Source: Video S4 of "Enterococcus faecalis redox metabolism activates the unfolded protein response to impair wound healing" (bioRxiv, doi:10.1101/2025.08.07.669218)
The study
The authors infect cultured skin cells with E. faecalis and examine bacterial redox metabolism, the host unfolded protein response (UPR) and the behaviour of wounded cell layers.

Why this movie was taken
It is part of the scratch wound tests combining a bacterial mutant with a drug. Confluent HaCaT human keratinocytes were scratched with a P200 pipette tip and infected (600 bacteria per cell) for 3 h, then washed and given medium with antibiotics. Brightfield, 10x, no fluorescent marker. Four panels: left, wild-type E. faecalis OG1RF (WT); right, a mutant lacking the extracellular electron transport operon (ΔEET). Top, 0.5% DMSO (solvent control); bottom, IRE1i (4µ8c, 50 µM, added 1 h before infection), which blocks the RNase activity of the UPR sensor IRE1. The methods give one image every 30 min for 45 h; no clock or scale bar is visible in the two frames seen, and the exact start time is unsure.

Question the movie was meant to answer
Does the scratch area change over time, and does this differ between bacterial strains and with or without the IRE1 inhibitor?

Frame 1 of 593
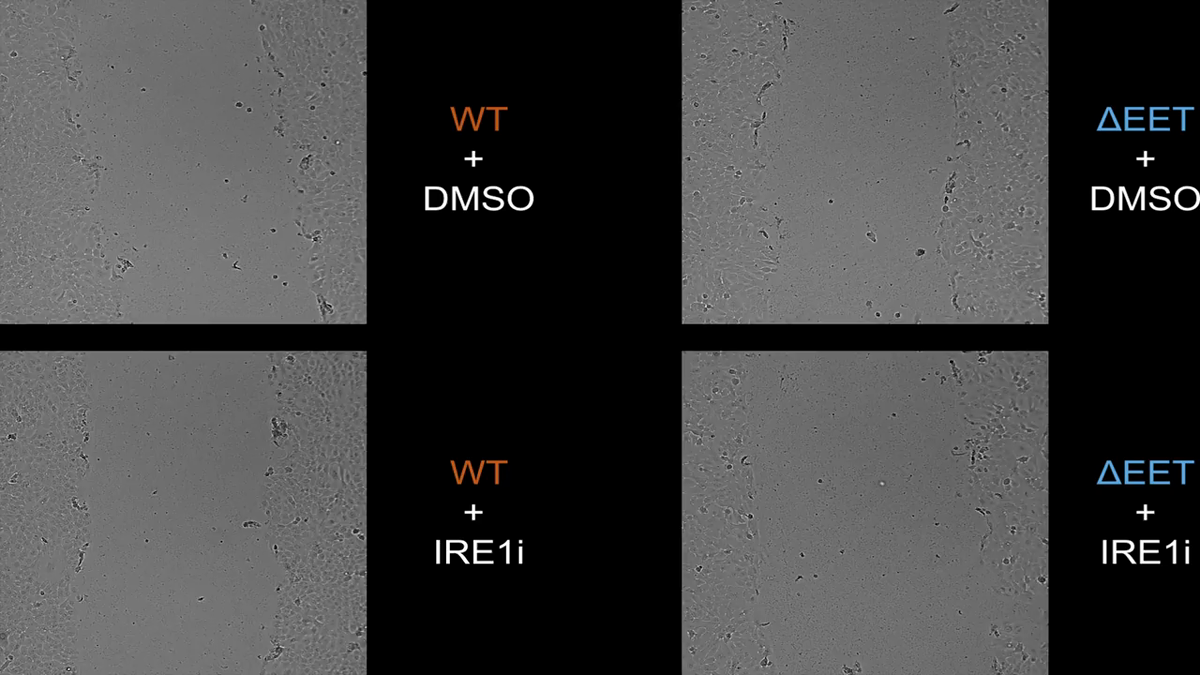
Each panel holds a sheet of HaCaT keratinocytes that has just lost a strip of cells, leaving two free edges facing each other across bare substrate. Keratinocytes normally respond to such an edge by extending lamellipodia and crawling inward while still joined to their neighbours, with division adding cells behind the front.

The experiment asks whether infection alters that response through stress in the endoplasmic reticulum. Extracellular electron transport lets E. faecalis pass electrons from its membrane to outside acceptors; where oxygen accepts them, reactive oxygen species can form and probably stress the host cells. IRE1 senses misfolded protein in the ER, and its RNase splices XBP1 mRNA and degrades other transcripts. 4µ8c blocks that RNase, so the panels can test whether IRE1 output shapes migration with either strain.

At present all four wounds are open. The sheets behind the edges remain packed and cobblestone-like, and no broad lamellipodia are evident at this magnification. Dark clumps along the margins are probably cells torn or rolled up by the tip, and rounded bodies in the gap are likely detached cells; individual bacteria cannot be identified. The ΔEET + IRE1i gap starts somewhat wider, so closure should be judged against each panel's own starting width.

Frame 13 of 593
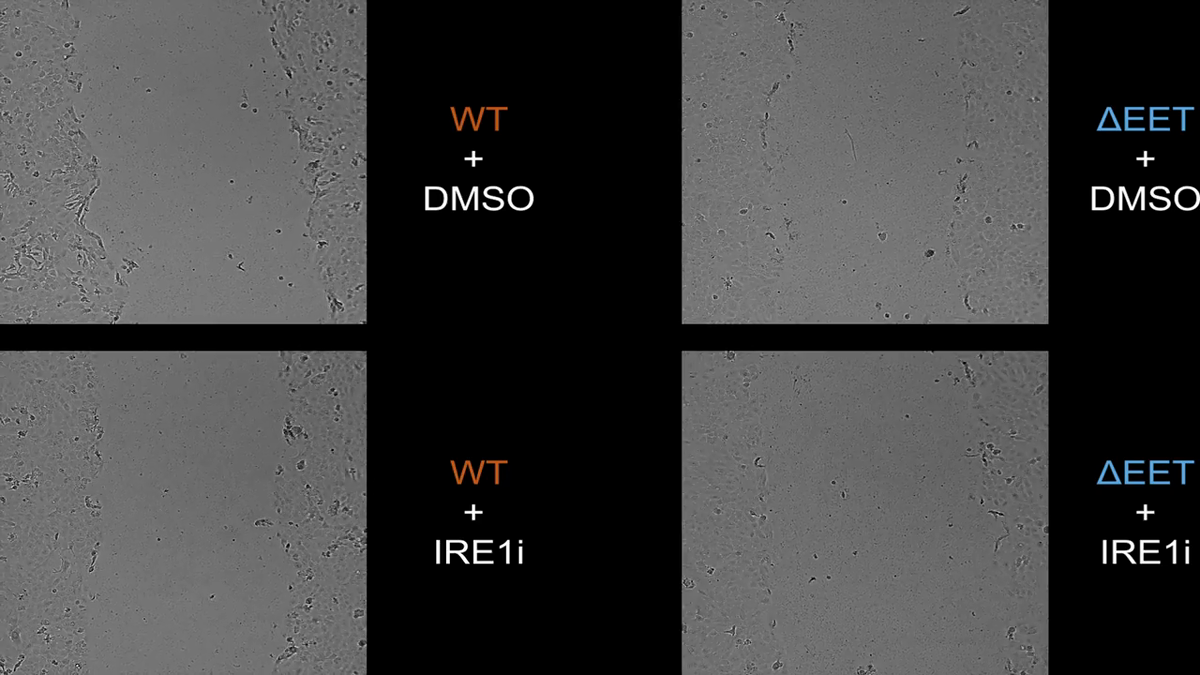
The wild-type-infected DMSO sheet is contracting rather than closing. Measured against debris stuck in the gap, both margins have pulled back, the left into a scalloped bay and the right mainly along its upper middle, so the gap is about 6% wider than at the start. Cells there have become thin, refractile and strand-like, and dark clusters of shrunken cells have appeared several rows behind the edge, so the disturbance is not just tip damage. Keratinocytes are probably losing adhesion to the substrate while actomyosin tension draws them together; early death or injury from the heavy infection could look the same.

The other sheets change less. WT + IRE1i gains some compact dark clusters on both sides, but its margins hold. Both ΔEET sheets stay mostly flat with edges near their starting lines. This fits EET-dependent damage, but uneven scratching or washing could also contribute.

No panel shows measurable closure; small common shifts of edges and debris are stage drift. If the stated imaging interval holds, only about an hour has passed, so little advance is expected.

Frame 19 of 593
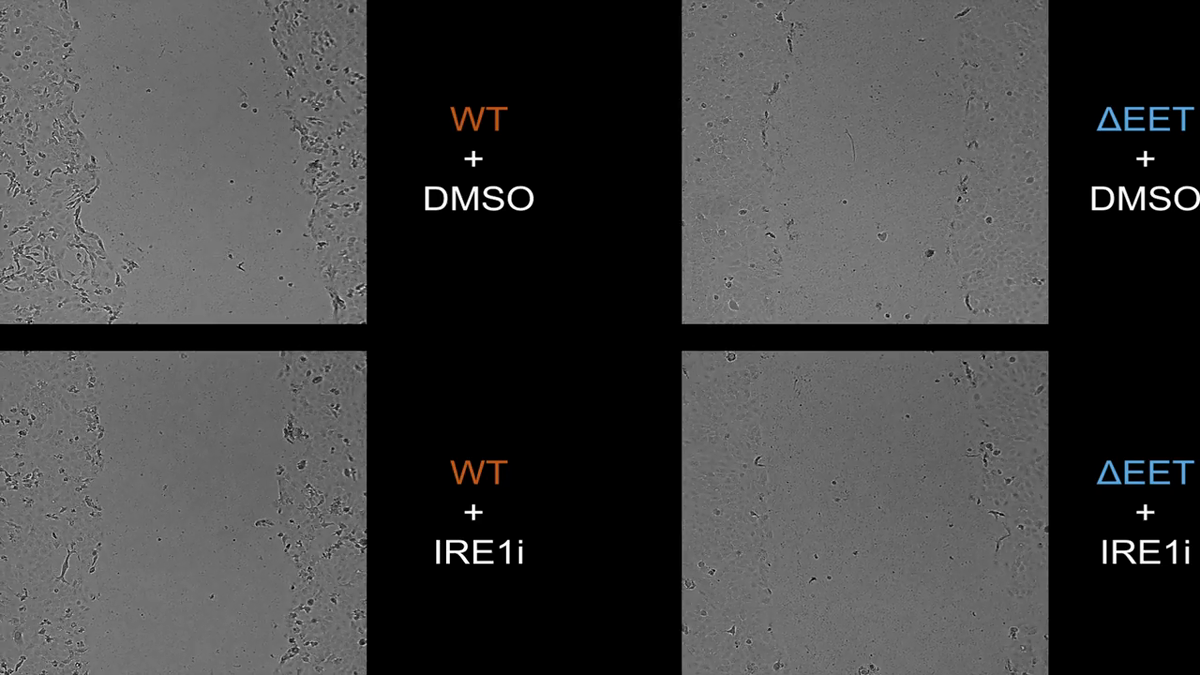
The wild-type-infected sheets are breaking down from within, and this now includes the one given IRE1 inhibitor. In WT + DMSO, shrunken, strand-like cells that were concentrated in the lower left sheet now reach through its upper part too, and more appear on the opposite side. In WT + IRE1i, compact dark cells are scattered through both sheets, and a small hole has opened around a stretched cell behind the left edge.

Because cells shrink individually, far from the scratch, infection injury now explains this better than tip damage. Shrinking cells probably detach from neighbours, opening holes, while the outer margins barely move. If imaging began after the antibiotic wash, this may be delayed injury or the work of surviving intracellular bacteria.

Both ΔEET sheets stay flat and largely intact, strengthening the link to EET, perhaps through oxidants. Blocking IRE1 RNase has not prevented early damage. No wound is measurably closing.

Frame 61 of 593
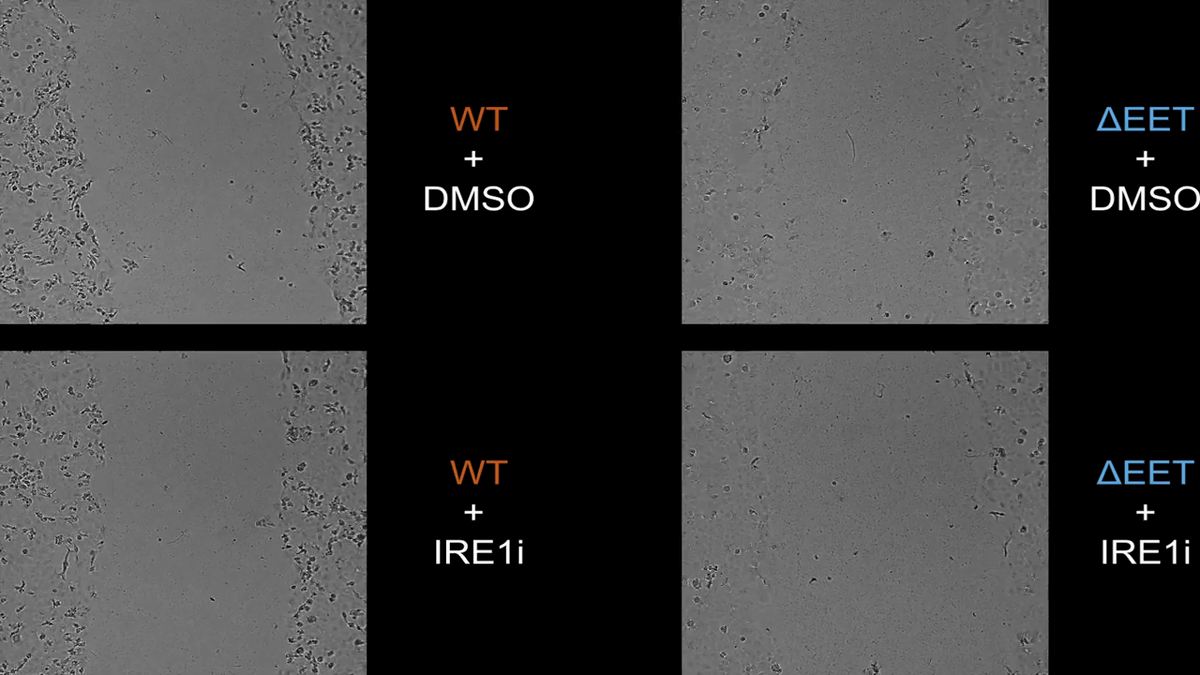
The wild-type-infected keratinocytes are moving from contraction to collapse, and in WT + DMSO the wound is widening as they do so. Stretched strands along the left margin and around its hollow bay gradually break into short, dark bodies, and both margins keep drawing back, so the gap is now about 15% wider than at the start. Contraction and cell-by-cell injury therefore seem to go together: cells probably shorten as they lose junctions and substrate grip, some while dying. Brightfield cannot separate apoptosis from necrosis.

WT + IRE1i is catching up in shrunken cells, which now fill both sheets, yet its margins stay at their starting lines. Blocking IRE1 RNase has at most delayed cell shrinkage, but this sheet has not retracted.

The ΔEET sheets show fainter cell outlines and scattered round bodies, with or without inhibitor. Uninfected wells in a companion movie show the same fading and similar scattered round bodies at this stage, so this is mostly defocus and ordinary cell shedding, not evidence of infection injury. The strain difference remains clear. By the stated interval about 5 h have passed, and no front has measurably advanced; uninfected fronts have barely started by then too.

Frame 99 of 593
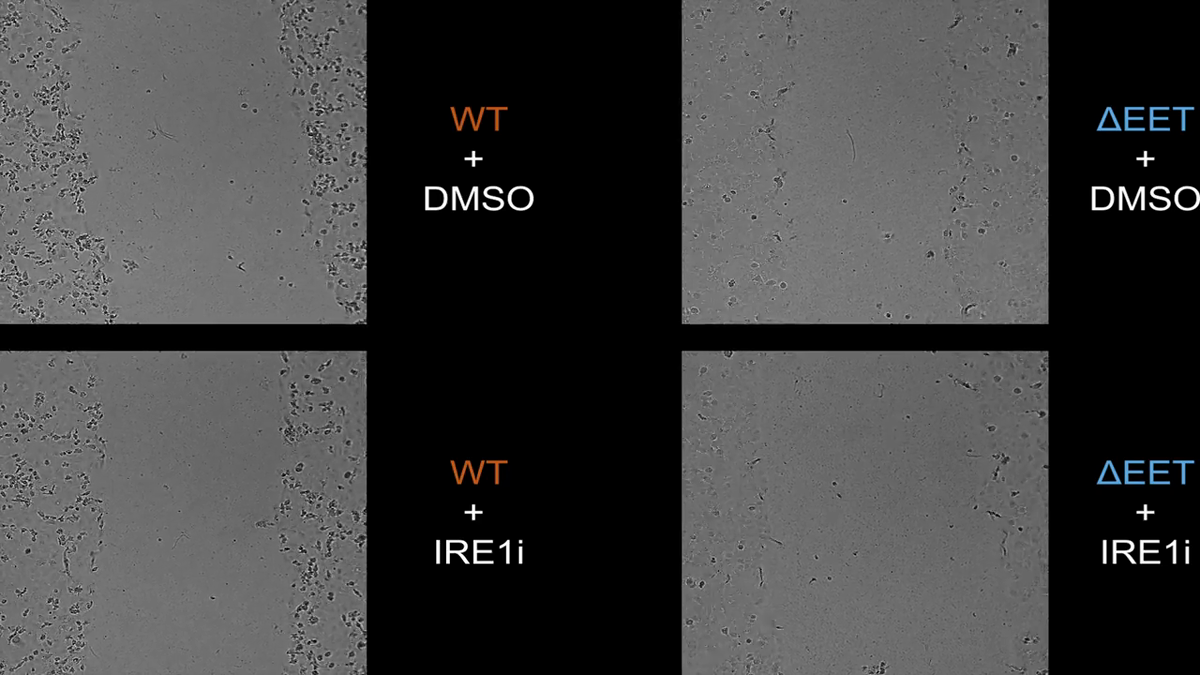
The wild-type-infected keratinocytes keep rearranging, but their collapse has slowed and the WT + DMSO wound has stopped widening. There, remaining strand-like cells shorten and gather into compact clumps on both sides of the gap, and the strand of cells rimming the left bay breaks and pulls into clumps. Farther down that margin one cell briefly extends a thin process to debris in the gap and then loses it, so some cells there are still alive and active. Dark bodies that can be followed typically shift by about a third of a cell width over these 3 h, while debris on the bare substrate stays put. They are therefore probably not simply glued to the dish; neighbours they still adhere to may be moving them. Pale areas between them could be flat survivors or bare substrate; brightfield cannot tell.

In WT + IRE1i, the number of dark cells has levelled off and the margins still hold. The two wild-type conditions look alike in shrunken cells, but only the one without inhibitor has retracted.

The ΔEET sheets show no comparable damage: flat cells with faint outlines persist among scattered round ones. They probably keep enough attached cells to migrate later, yet neither front has clearly advanced. By the stated interval, about 8 h have passed, and all four gaps remain open.

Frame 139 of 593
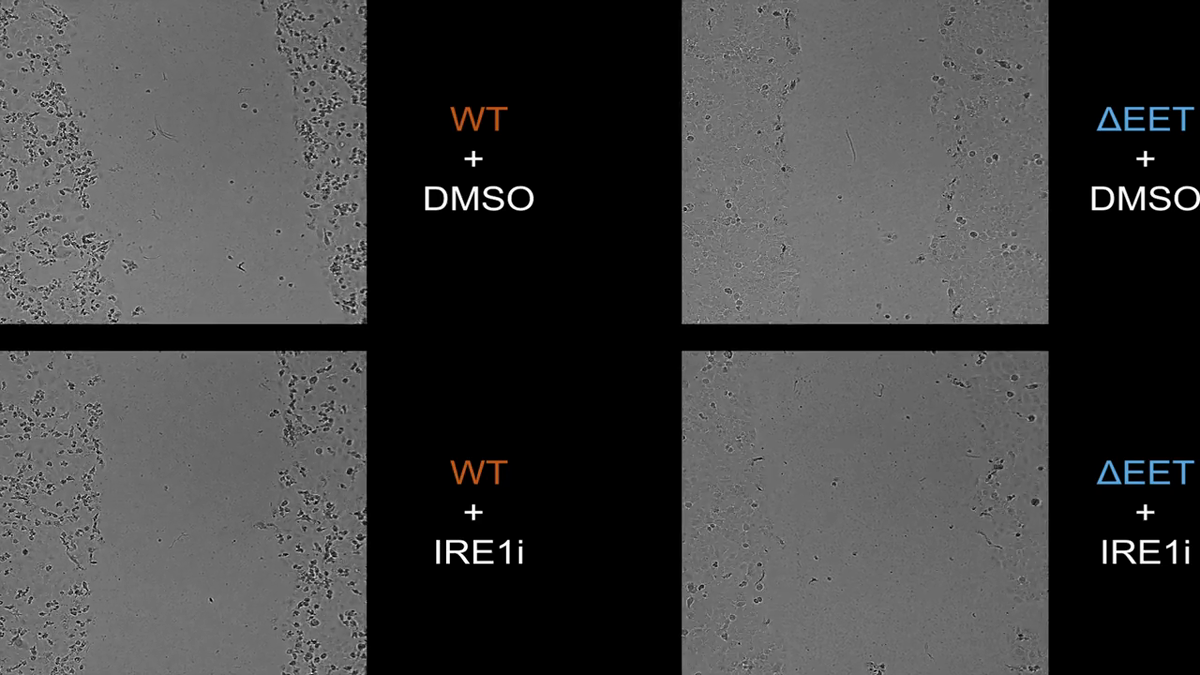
The first keratinocytes to advance are those in the ΔEET + DMSO wound. Cobblestone outlines are visible again in both of its sheets, confirming that the cells had not been lost, though focus may explain their return. Both fronts now lie inside the debris that marked the cut, the right one further, and the gap has narrowed by roughly 15%. Uninfected keratinocytes in a companion movie close about as much by this time after a similar lag, so this looks like ordinary collective crawling. ΔEET + IRE1i also retains flat cells, but its advance is uncertain because its edges are faint.

In WT + DMSO, pale areas with smooth edges lie among and just ahead of the dark clumps along the right margin, so at least some flat, attached cells survive between injured neighbours. They have not yet carried the margin forward: the gap is still about as wide as at its greatest retraction. The clumps shift and regroup without net advance. WT + IRE1i changes little.

By the stated interval, about 11.5 h have passed, and all four gaps remain wide.

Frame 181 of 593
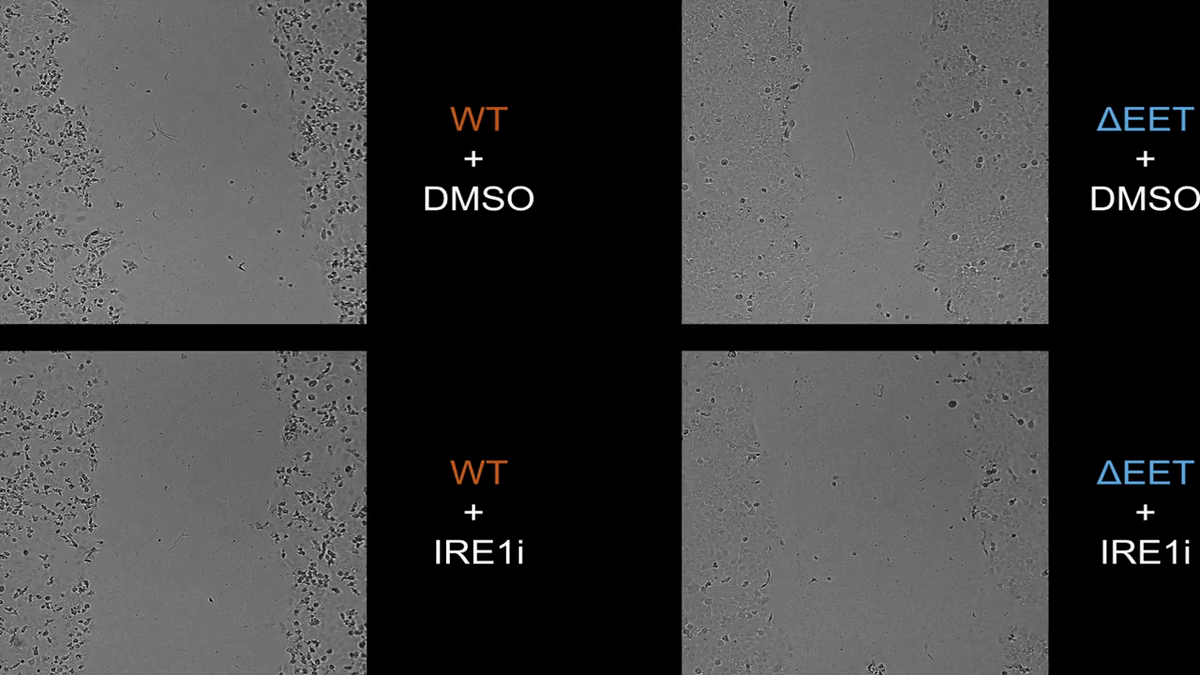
The ΔEET-infected keratinocytes are now closing the wound as a sheet. In ΔEET + DMSO, the right front bulges inward in smooth lobes and has reached a clump that lay in the gap, while the left front advances somewhat less; about a third of the starting width is now gone. Debris fixed in the gap has not moved, so this is migration rather than drift. The steady, gradual advance and the unbroken sheet behind it fit collective crawling through intact junctions, with lamellipodia probably pulling at the front. Division may contribute, but is not resolved here.

ΔEET + IRE1i has also begun to move, more slowly. Its right front gains the most ground, with lobes of flat cells filling in the lower part of that margin, while its left front inches forward. IRE1 RNase activity may help migration, or 4µ8c may slow cells nonspecifically.

In WT + DMSO, shrunken cells persist between flat patches, and both margins change: the right one turns slightly inward for the first time since it retracted, and part of the left regains ground while clumps at its top pull back into a new bay. WT + IRE1i barely moves. By the stated interval, about 15 h have passed.

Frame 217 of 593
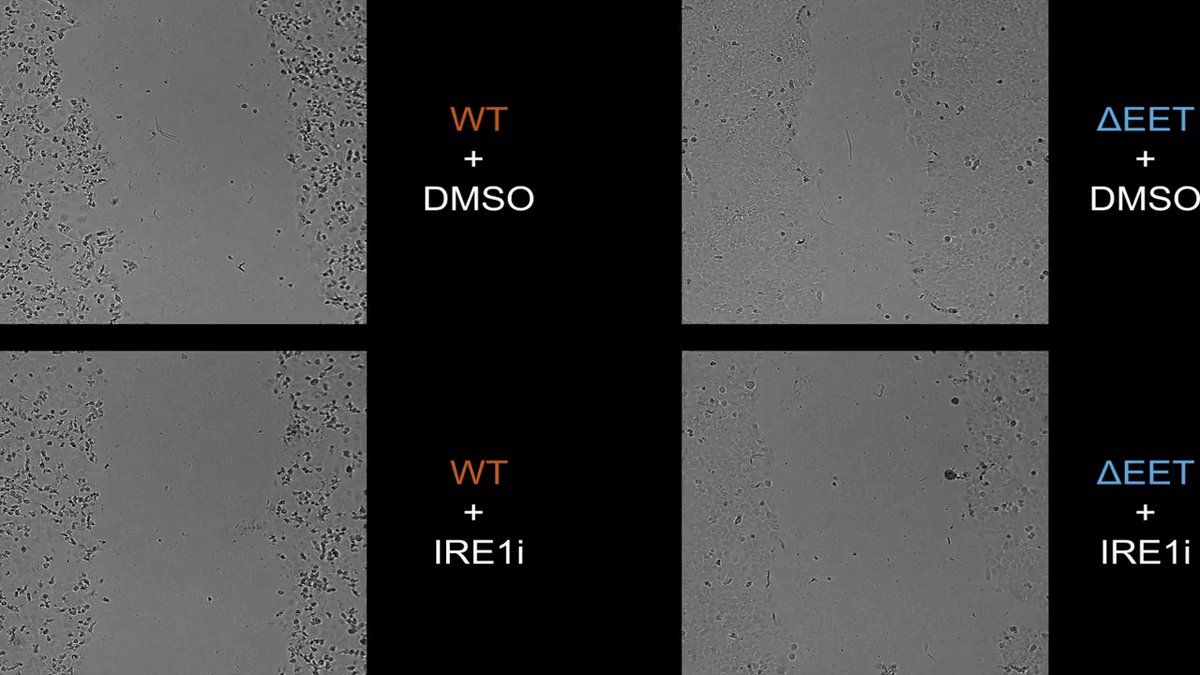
The ΔEET + DMSO keratinocytes keep closing their wound from both sides, and nearly half of its starting width is now covered. Both fronts edge closer to the thread fixed in the gap, and the sheets behind them keep their packed cobblestone outlines. A front that advances without leaving holes suggests that follower cells move with the leaders, probably through cadherin junctions. Spreading or division could also help cover the new ground.

In ΔEET + IRE1i, flat cells emerge more clearly along the right margin as several dark clumps there disappear, probably by detaching. That side therefore retains more living cells than its patchy look suggested. Both fronts gain a little, each by only 2–3% of the gap, the left mostly in its lower half. This again fits slower migration under 4µ8c, through IRE1 or off-target effects. The large dark body beside the right front drifted in and lodged, so it is not migration.

In WT + DMSO, shrunken bodies are slowly carried inward with the right margin, and the middle of the left margin fills in. Bodies moving in step with an advancing edge suggest that they ride on, or are attached to, surviving flat cells. WT + IRE1i stays nearly static. By the stated interval, about 18 h have passed.

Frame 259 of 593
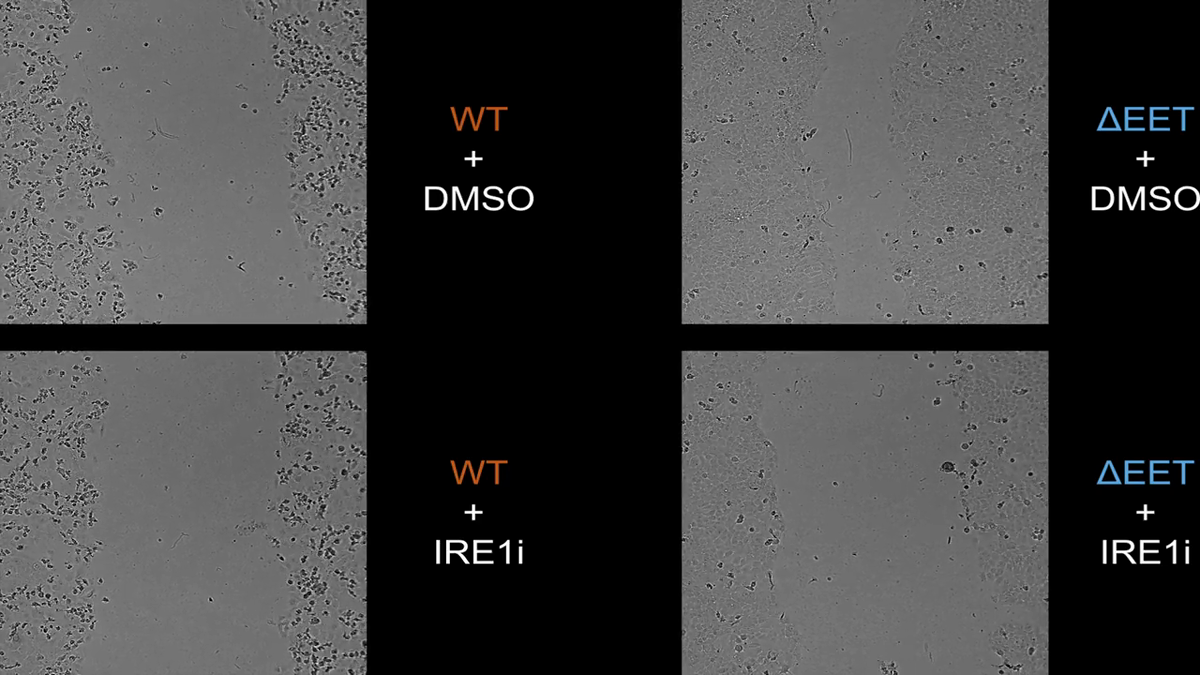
The ΔEET + DMSO keratinocytes keep crawling inward as joined sheets, and their gap narrows by a little over a quarter in this interval, including at the level of the fixed thread. The right front gains more ground there, while the left front has now reached the curved fibre below it. Advance is gradual and no cells break away, so leaders and followers probably still share force through their junctions. Dark round bodies over the right sheet change place between times, so they are more likely loose dead cells than dividing ones, and closure does not depend on them.

In ΔEET + IRE1i, both sheets edge forward by small, similar amounts: the left as a smooth, flat front, mostly low down, and the right beneath its litter of dark bodies. Cells under 4µ8c can therefore still migrate, only more slowly, which may reflect lost IRE1 output or drug toxicity.

In WT + DMSO, the margins creep slightly further inward, with flat cells visible at and between the clumps on the right, suggesting a few motile survivors. WT + IRE1i stays essentially still, at about 21.5 h by the stated interval.

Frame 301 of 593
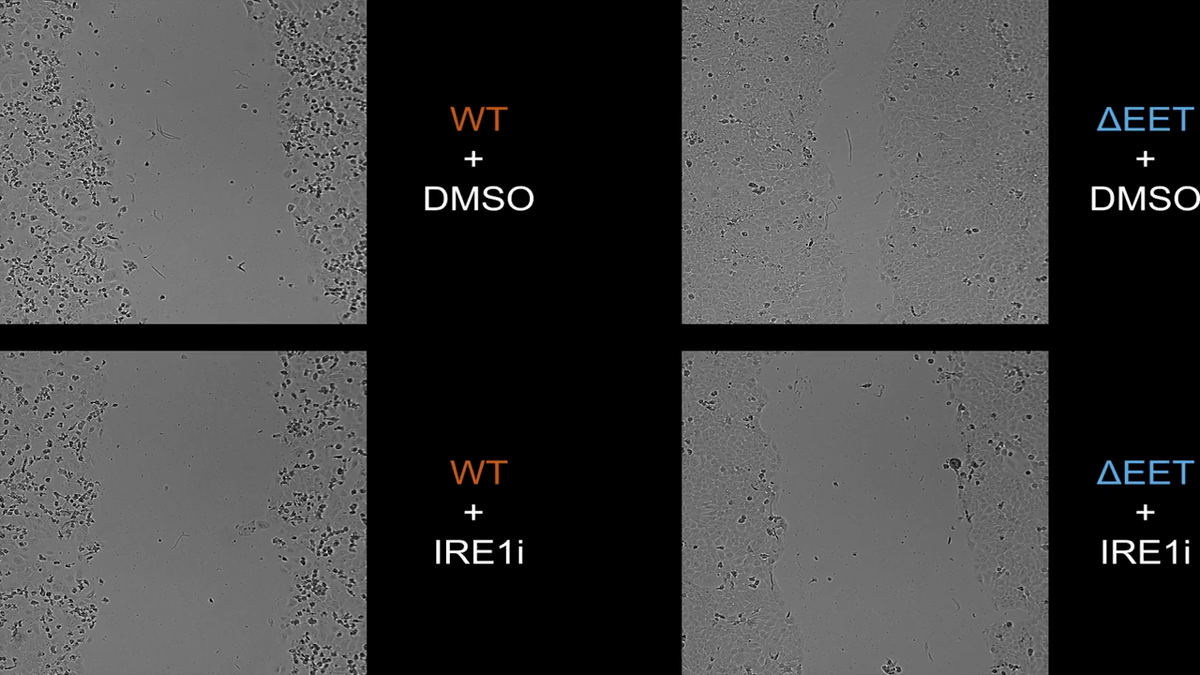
The ΔEET + DMSO keratinocytes keep closing their wound as two joined sheets, leaving a narrow channel about 30% of the starting width. Near its lower end both fronts move in gradually, while beside the fixed thread the left front gains less than the right, so advance is uneven along the margin. Several dark round bodies leave the right sheet and expose unbroken cobblestone beneath, while others settle elsewhere, supporting the view that they are loose dead cells resting on living ones.

In ΔEET + IRE1i, the right side now also shows packed, flat cells up to the margin, apart from one remaining notch. Its right front moves in slightly and its left front hardly at all, and the gap stays wide, roughly 15–20% narrower than at the start. Cell loss alone thus explains slow closure less well; weaker migration, from IRE1 inhibition or drug toxicity, is more likely.

In WT + DMSO, outlines of flat, joined cells now show between and beneath the shrunken bodies, and the margins have crept in until the gap is back near its starting width, without net closure. WT + IRE1i also shows flat cells but has neither retracted nor advanced. By the stated interval this last picture is about 24 h.

